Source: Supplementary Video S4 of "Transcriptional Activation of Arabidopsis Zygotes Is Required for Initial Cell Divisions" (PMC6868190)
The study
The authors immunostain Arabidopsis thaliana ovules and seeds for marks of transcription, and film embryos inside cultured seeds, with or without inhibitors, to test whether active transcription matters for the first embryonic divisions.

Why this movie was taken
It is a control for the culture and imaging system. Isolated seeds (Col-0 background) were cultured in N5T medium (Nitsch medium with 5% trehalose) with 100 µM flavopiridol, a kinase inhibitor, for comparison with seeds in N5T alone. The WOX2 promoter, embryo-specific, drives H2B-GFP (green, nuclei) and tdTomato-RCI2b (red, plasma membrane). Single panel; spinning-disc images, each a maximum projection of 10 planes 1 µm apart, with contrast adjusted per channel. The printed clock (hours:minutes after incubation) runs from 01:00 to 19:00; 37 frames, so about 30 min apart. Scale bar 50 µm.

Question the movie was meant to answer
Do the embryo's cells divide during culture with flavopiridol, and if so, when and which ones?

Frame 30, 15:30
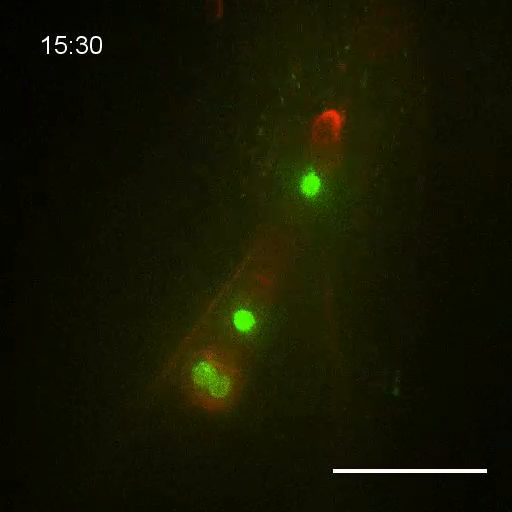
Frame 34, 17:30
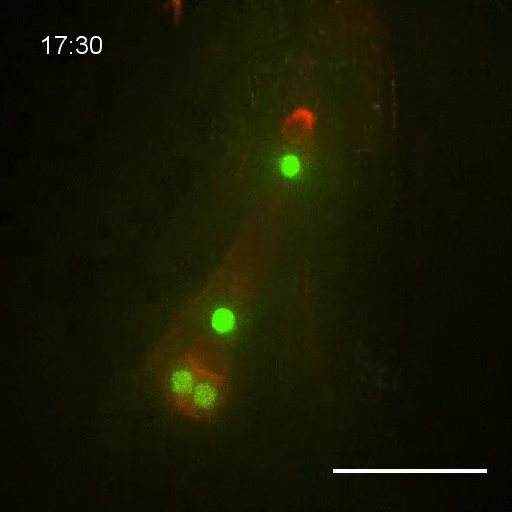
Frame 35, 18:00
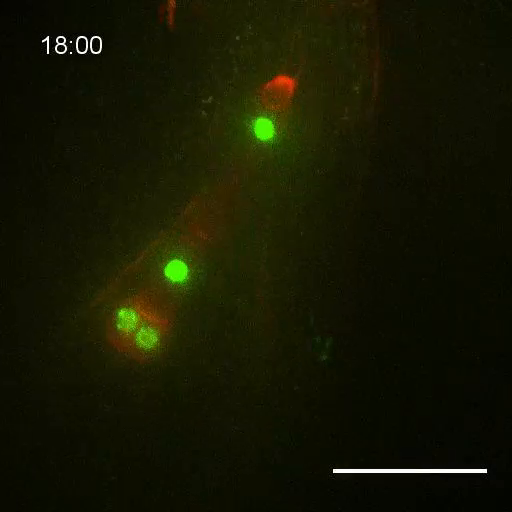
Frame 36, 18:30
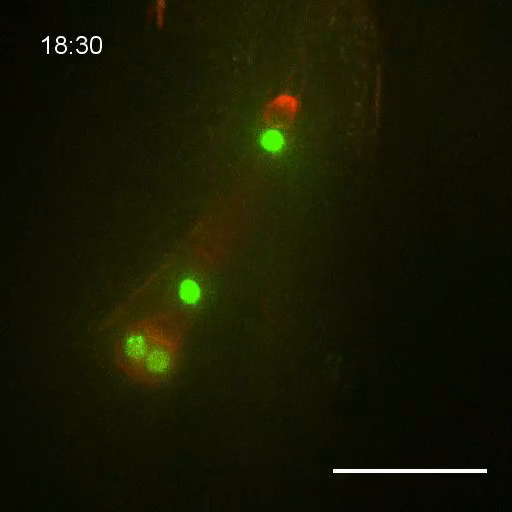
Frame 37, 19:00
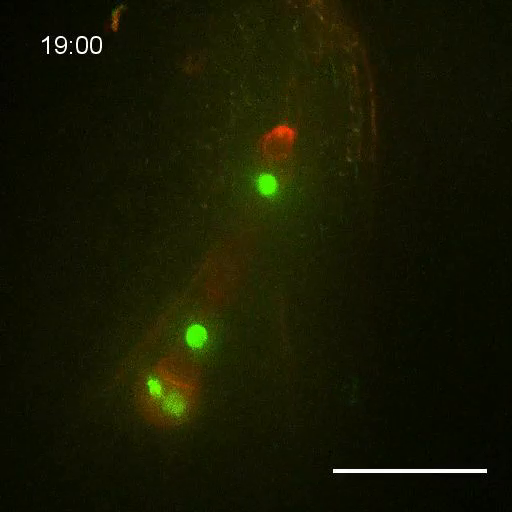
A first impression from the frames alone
One apical sister condenses late and alone under flavopiridol. Frames: at 19:00 one apical nucleus is a small, bright, lumpy body of roughly 4 by 6.5 µm, after being about 7 µm across at 18:30. Its sister stays larger, dimmer and grainy. Notes on the N5T-only embryo: both apical nuclei had divided by 09:00. Inference: this cell may have entered mitosis about ten hours late and out of step with its sister, through uneven drug exposure, loss of drug activity or a different cycle position. It could also be pyknosis in one cell. Mitotic entry would mean that the cell-cycle kinases are not fully blocked. Death would make this the first toxic effect seen. The movie stops before either can be told.

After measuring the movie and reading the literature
One drugged embryo nucleus condenses before the film ends
In the last frame of a film of one plant embryo treated with a drug that stops cell division, one of its four visible nuclei abruptly becomes small and bright, which may be a late attempt to divide or the start of cell death, and the film stops too soon to tell.

What can be decided first: the tests that would separate division from death cannot be run here. There are no frames after 19:00, no spindle or viability marker and no raw stack. The claim is one nucleus of four, in one embryo, in the only flavopiridol movie.

The change itself is real. Between 18:30 and 19:00 the outer apical nucleus falls from 34.6 to 22.0 µm2, becomes a 6.7 x 4.2 µm lumpy body and brightens, while its sister stays at 42-43 µm2. Its summed H2B-GFP does not fall. A nucleus leaving the projected volume should lose signal, as a fading nucleus in S3 does. The basal nuclei show no matching change. This is compaction of one nucleus.

Its meaning is open. In the untreated film S3, at the same frame interval, a basal nucleus just before its daughters appear shrinks from 32.1 to 22.7 µm2 and measures 6.5 x 4.5 µm, nearly the same body. That makes late mitotic entry slightly the leading reading, about 50%. Two measurements go against it. The treated nucleus had already shrunk by about 15% in the hour before, whereas two of two control nuclei grew or held steady. And both control figures lost about a fifth of their summed signal, which the treated one did not, although saturation clouds that comparison. Early shrinkage followed by collapse also fits pyknosis, about 41%.

Two parts of the first reading should be softened. A one-frame lead by one sister is not remarkable: in S3 the four upper-tier nuclei divide over about 1.5 h, though the earlier pair divided within one frame. And death would not reveal drug toxicity, because 9 of 48 embryos died without drug and 9 of 41 with it. No cause, such as uneven exposure or drug loss, was tested.

The paper uses this movie as its example of arrest and prints the same 19:00 frame in Fig. 3b, where the small bright nucleus is visible but unremarked. It also counts 2 of 32 flavopiridol embryos as late-dividing, plotted near 19 h, without saying whether this is one of them. Late escape is therefore already in its data as a kind. Recordings were to last at least 20 h, so the authors may hold the deciding frames. Searches found no plant paper describing this event. What remains new is small: the published arrest example ends on a nucleus that may not be at rest.

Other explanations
1. PYKNOSIS / EARLY CELL DEATH, about 41%. For: earlier shrinkage, unlike 2 of 2 control mitoses; compaction without signal loss; only one cell; 'cell shrinkage or loss of fluorescent signals' is the paper's death criterion. Against: no visible cell collapse; final size equals one control mitotic figure; no proven death example was available for comparison. The death fraction is similar without drug (9 of 48 in N5T, 9 of 41 in flavopiridol), so even death would not show drug toxicity.
2. CONDENSATION WITHOUT PROPER MITOSIS (premature or catastrophic), about 7%. Inferred for flavopiridol in human p53-null cells. Untested here.
3. PROJECTION EDGE, FOCUS, CONTRAST OR VIDEO ARTEFACT, about 2%. Loss from the volume would lower summed signal. In S3 a suspensor nucleus that fades (probably drifting out of the stack, inferred) falls in area from 24.5 to 15.6 µm2 and in signal from 52.0k to 37.5k. The S4 nucleus keeps its signal and brightens, and its neighbours do not follow.
ON ASYNCHRONY: a one-frame lead is not abnormal in itself. In untreated S3 the four upper-tier nuclei divide between about 21:00 and 22:30. Against that, at the comparable two-nucleus stage S3 divided within one frame (one embryo).

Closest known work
Nearest: PMC6868190 (opened; source). Same embryo and same frame in Fig. 3b, and 2/32 flavopiridol embryos with a late division. Left as new: only the description of one sister nucleus compacting alone at 19:00.
PMC5955096 (opened at passages): flavopiridol gives G1 or G2/M arrest and inferred mitotic catastrophe in human osteosarcoma cells; different organism and dose, no live single-sister event.
PMC6386405 (opened at passages): geometry of early Arabidopsis divisions; the passages gave no sister timing.
PMC7730373 (seen in search, not opened): roscovitine, another CDK inhibitor, in tobacco BY-2 cells; different question.
Searches found no plant paper showing this event.

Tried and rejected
Volume-edge clipping and focus loss: rejected by flat summed signal, higher brightness and unchanged sister, with a fading S3 nucleus as a contrast.
Global contrast change: basal nuclei unchanged.
Haze as a test of nuclear envelope breakdown: rises about 1.2-1.3x in control figures; S4 frame 37 (23, 18 at 2-3 and 3-4 µm) is barely above frame 33 (20, 16), so unusable.
Brightness rise as a test of mitosis: unusable, because control nuclei are already saturated.
S6 (triptolide) as a death comparison: that nucleus loses about a third of its signal (20.6k to 13.6k) with little compaction; it resembles neither case and is not proven death.
Apical division within S4 before frame 24: no condensed figure in the sampled frames and cluster signal stays at 87-95k from frame 5 to 23, so two overlapping nuclei turning into view is likelier; but signal rose from 75k at frame 1, and it is not proven.
Two automatic centre sets were wrong in frames 33 and 35, and the 'inner' entries for frames 29, 30 and 32 are a basal nucleus; none is used here. A check repeated frames 33-37 with fixed centres.

